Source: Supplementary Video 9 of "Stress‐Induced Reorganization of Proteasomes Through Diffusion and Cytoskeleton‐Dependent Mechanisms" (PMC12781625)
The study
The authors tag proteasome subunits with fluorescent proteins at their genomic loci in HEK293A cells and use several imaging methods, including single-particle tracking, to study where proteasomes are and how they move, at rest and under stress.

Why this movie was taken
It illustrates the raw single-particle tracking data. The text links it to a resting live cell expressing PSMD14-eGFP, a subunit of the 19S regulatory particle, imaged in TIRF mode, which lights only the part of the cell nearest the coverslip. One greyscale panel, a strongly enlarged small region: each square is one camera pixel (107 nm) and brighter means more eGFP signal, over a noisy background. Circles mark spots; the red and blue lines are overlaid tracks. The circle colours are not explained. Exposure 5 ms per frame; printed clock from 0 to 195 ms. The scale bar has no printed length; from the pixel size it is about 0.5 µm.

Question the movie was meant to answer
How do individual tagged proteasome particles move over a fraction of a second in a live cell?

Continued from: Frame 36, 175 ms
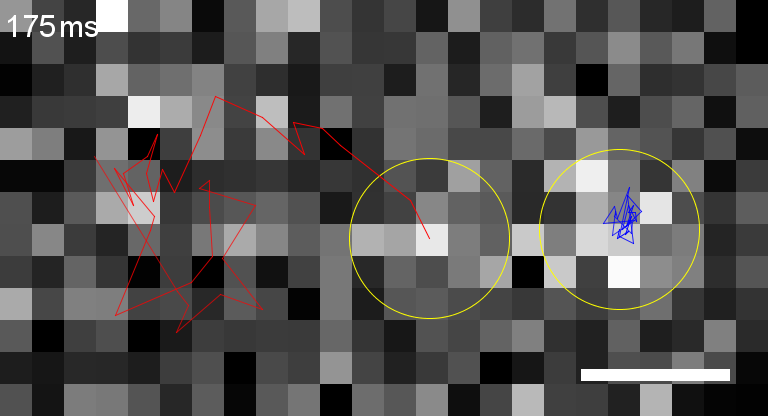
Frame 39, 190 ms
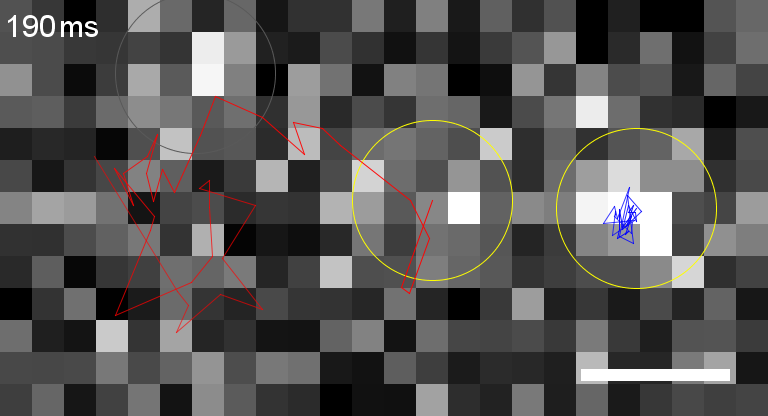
The first track no longer follows a clear proteasome particle, so its turn back says little about biology. It takes steps of about 0.19, 0.04 and 0.31 µm, returning to within 0.1 µm of its 170 ms position, a net shift of about 0.13 µm over 15 ms. The PSMD14-eGFP signal is a dim haze at 180 ms, and the last fit falls between separate bright pixels; all three detections are about as weak as background speckle. If they are one particle, the reversal suits a random search better than transport, but links between noise spots would look the same.

The second particle remains tethered, with steps of about 0.06-0.08 µm inside its 0.2 µm area after 155 ms, where free diffusion would typically carry it 0.8-1.1 µm. It dims again at 180 ms to two bright pixels, then brightens and broadens by 190 ms, so its reversible fluctuations continue.

A bright unlinked candidate appears at 190 ms, about 0.1 µm from the first track's 140 ms position. It could be a particle left behind there, but a newcomer is equally plausible.

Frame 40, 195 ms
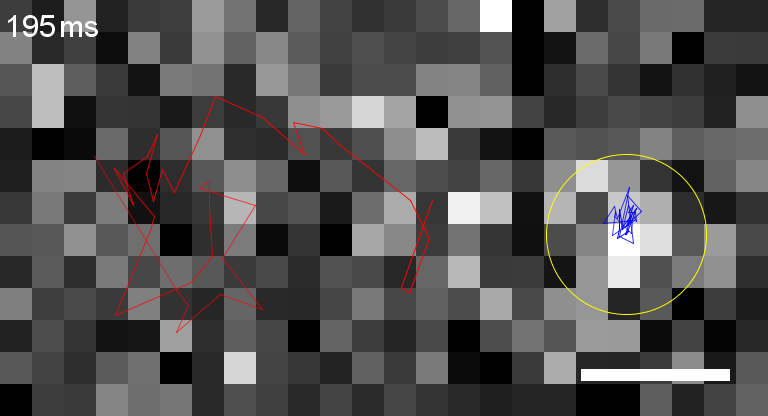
The second proteasome particle is still tethered when the movie ends. It shifts about 0.09 µm to one end of its 0.2 µm area, no more than its earlier jitter, while its PSMD14-eGFP signal narrows to a few bright pixels. After 160 ms, free diffusion would typically have carried it 0.8-1.1 µm. Engagement with a large substrate or attachment to a cell structure could hold it, but the movie identifies neither and gives only a minimum binding time.

The first particle goes undetected, leaving one bright pixel about 0.1 µm from its last fit. This extends the fading of the past 25 ms, in which its detections were close to background, so it probably moved deeper, blinked or bleached around 165-170 ms. The drawn net travel of about 1.1 µm rests on those weak links; up to 165 ms, its clear positions span just over 0.8 µm.

The candidate seen at 190 ms vanishes, so it was a brief visitor or noise, and gives little support for a particle left behind. Together the tracks suggest that resting cells contain both diffusing and held proteasomes, but two particles cannot give proportions.

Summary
26S proteasomes must meet ubiquitin-tagged proteins, probably mainly by diffusion. The 19S cap then grips and unfolds the substrate, PSMD14 removes its ubiquitin chain, and the 20S core degrades it. In this resting cell, PSMD14-eGFP reports 19S-containing particles near the coverslip, though free 19S or lid complexes would look alike.

One particle roams from 5 to 165 ms, often reversing, and its clear positions span just over 0.8 µm. Its spread grows in proportion to time, as in free diffusion at about 1 µm²/s. It lingers within 0.25 µm from 90 to 130 ms and travels on from 135 ms. The drawn track is longer, about 1.1 µm, but its first point, its 70 ms point and its end from 170 to 190 ms are close to background. A split signal at 155 ms suggests two particles overlapped for a time.

The other, tracked from 35 to 195 ms, keeps within about 0.2 µm, where free diffusion would typically carry it 0.8-1.1 µm. Its positions spread no further with time, so any diffusion is probably below about 0.02 µm²/s. It fades at 145 ms and reappears in place at 150 ms, so it is probably tethered and blinking. Neither substrates nor degradation are visible.

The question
The movie answers partly. It shows two kinds of motion over a fraction of a second: wandering that changes direction often, as expected of diffusion, and jitter around a fixed site. The contrast is already visible at 55 ms, is clear by 120 ms, and is strongest around 165 ms, before the wanderer fades. No sustained directed transport appears. The wandering particle's speed is uncertain because detections are missed and links are doubtful, especially at 0-5, 40-45, 70, 135-155 and 170-190 ms. The held particle's jitter is what a localisation error of about 0.04 µm around a fixed point would give: each step tends to undo the last. Two particles cannot give proportions, and the binding partner is unknown.

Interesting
1. The held site was probably occupied from the start. All four detections there at 0-20 ms lie within about 0.1 µm of where the track later settles, and the 20 and 35 ms spots are about 0.03 µm apart, so one tethered proteasome may have blinked out at 25-30 ms as at 145 ms. Confidence is moderate; a replacement at the same site is possible. In other work, about 20% of cytoplasmic proteasomes in neurons were engaged in degradation [PMC11911490], and proteasomes in an alga attach to material in the ER membrane [PMC6969544], so an engaged or membrane-attached particle is plausible here but not shown. Sticking to the glass should also be excluded. Longer recordings with a photostable HaloTag dye and a 20S co-label would test identity and binding time.

2. The wandering particle's lingering at 90-130 ms could be a weak encounter with a substrate or a crowded pocket. Confidence is low, because simulated free diffusion at 1-1.5 µm²/s contains such a run in roughly 6-25% of tracks. Comparing many tracks with simulated diffusion, then blocking ubiquitination with an E1 inhibitor, would test it.

3. Both signals surge and fade repeatedly. This could reflect two eGFPs on double-capped proteasomes, brief meetings between particles, blinking or depth changes. For the wanderer, the broader spot at 105-155 ms and the split at 155 ms favour a meeting; for the held particle, confidence in any one cause is low. Fixed-cell controls, stepwise photobleaching and two-colour tagging would separate them.

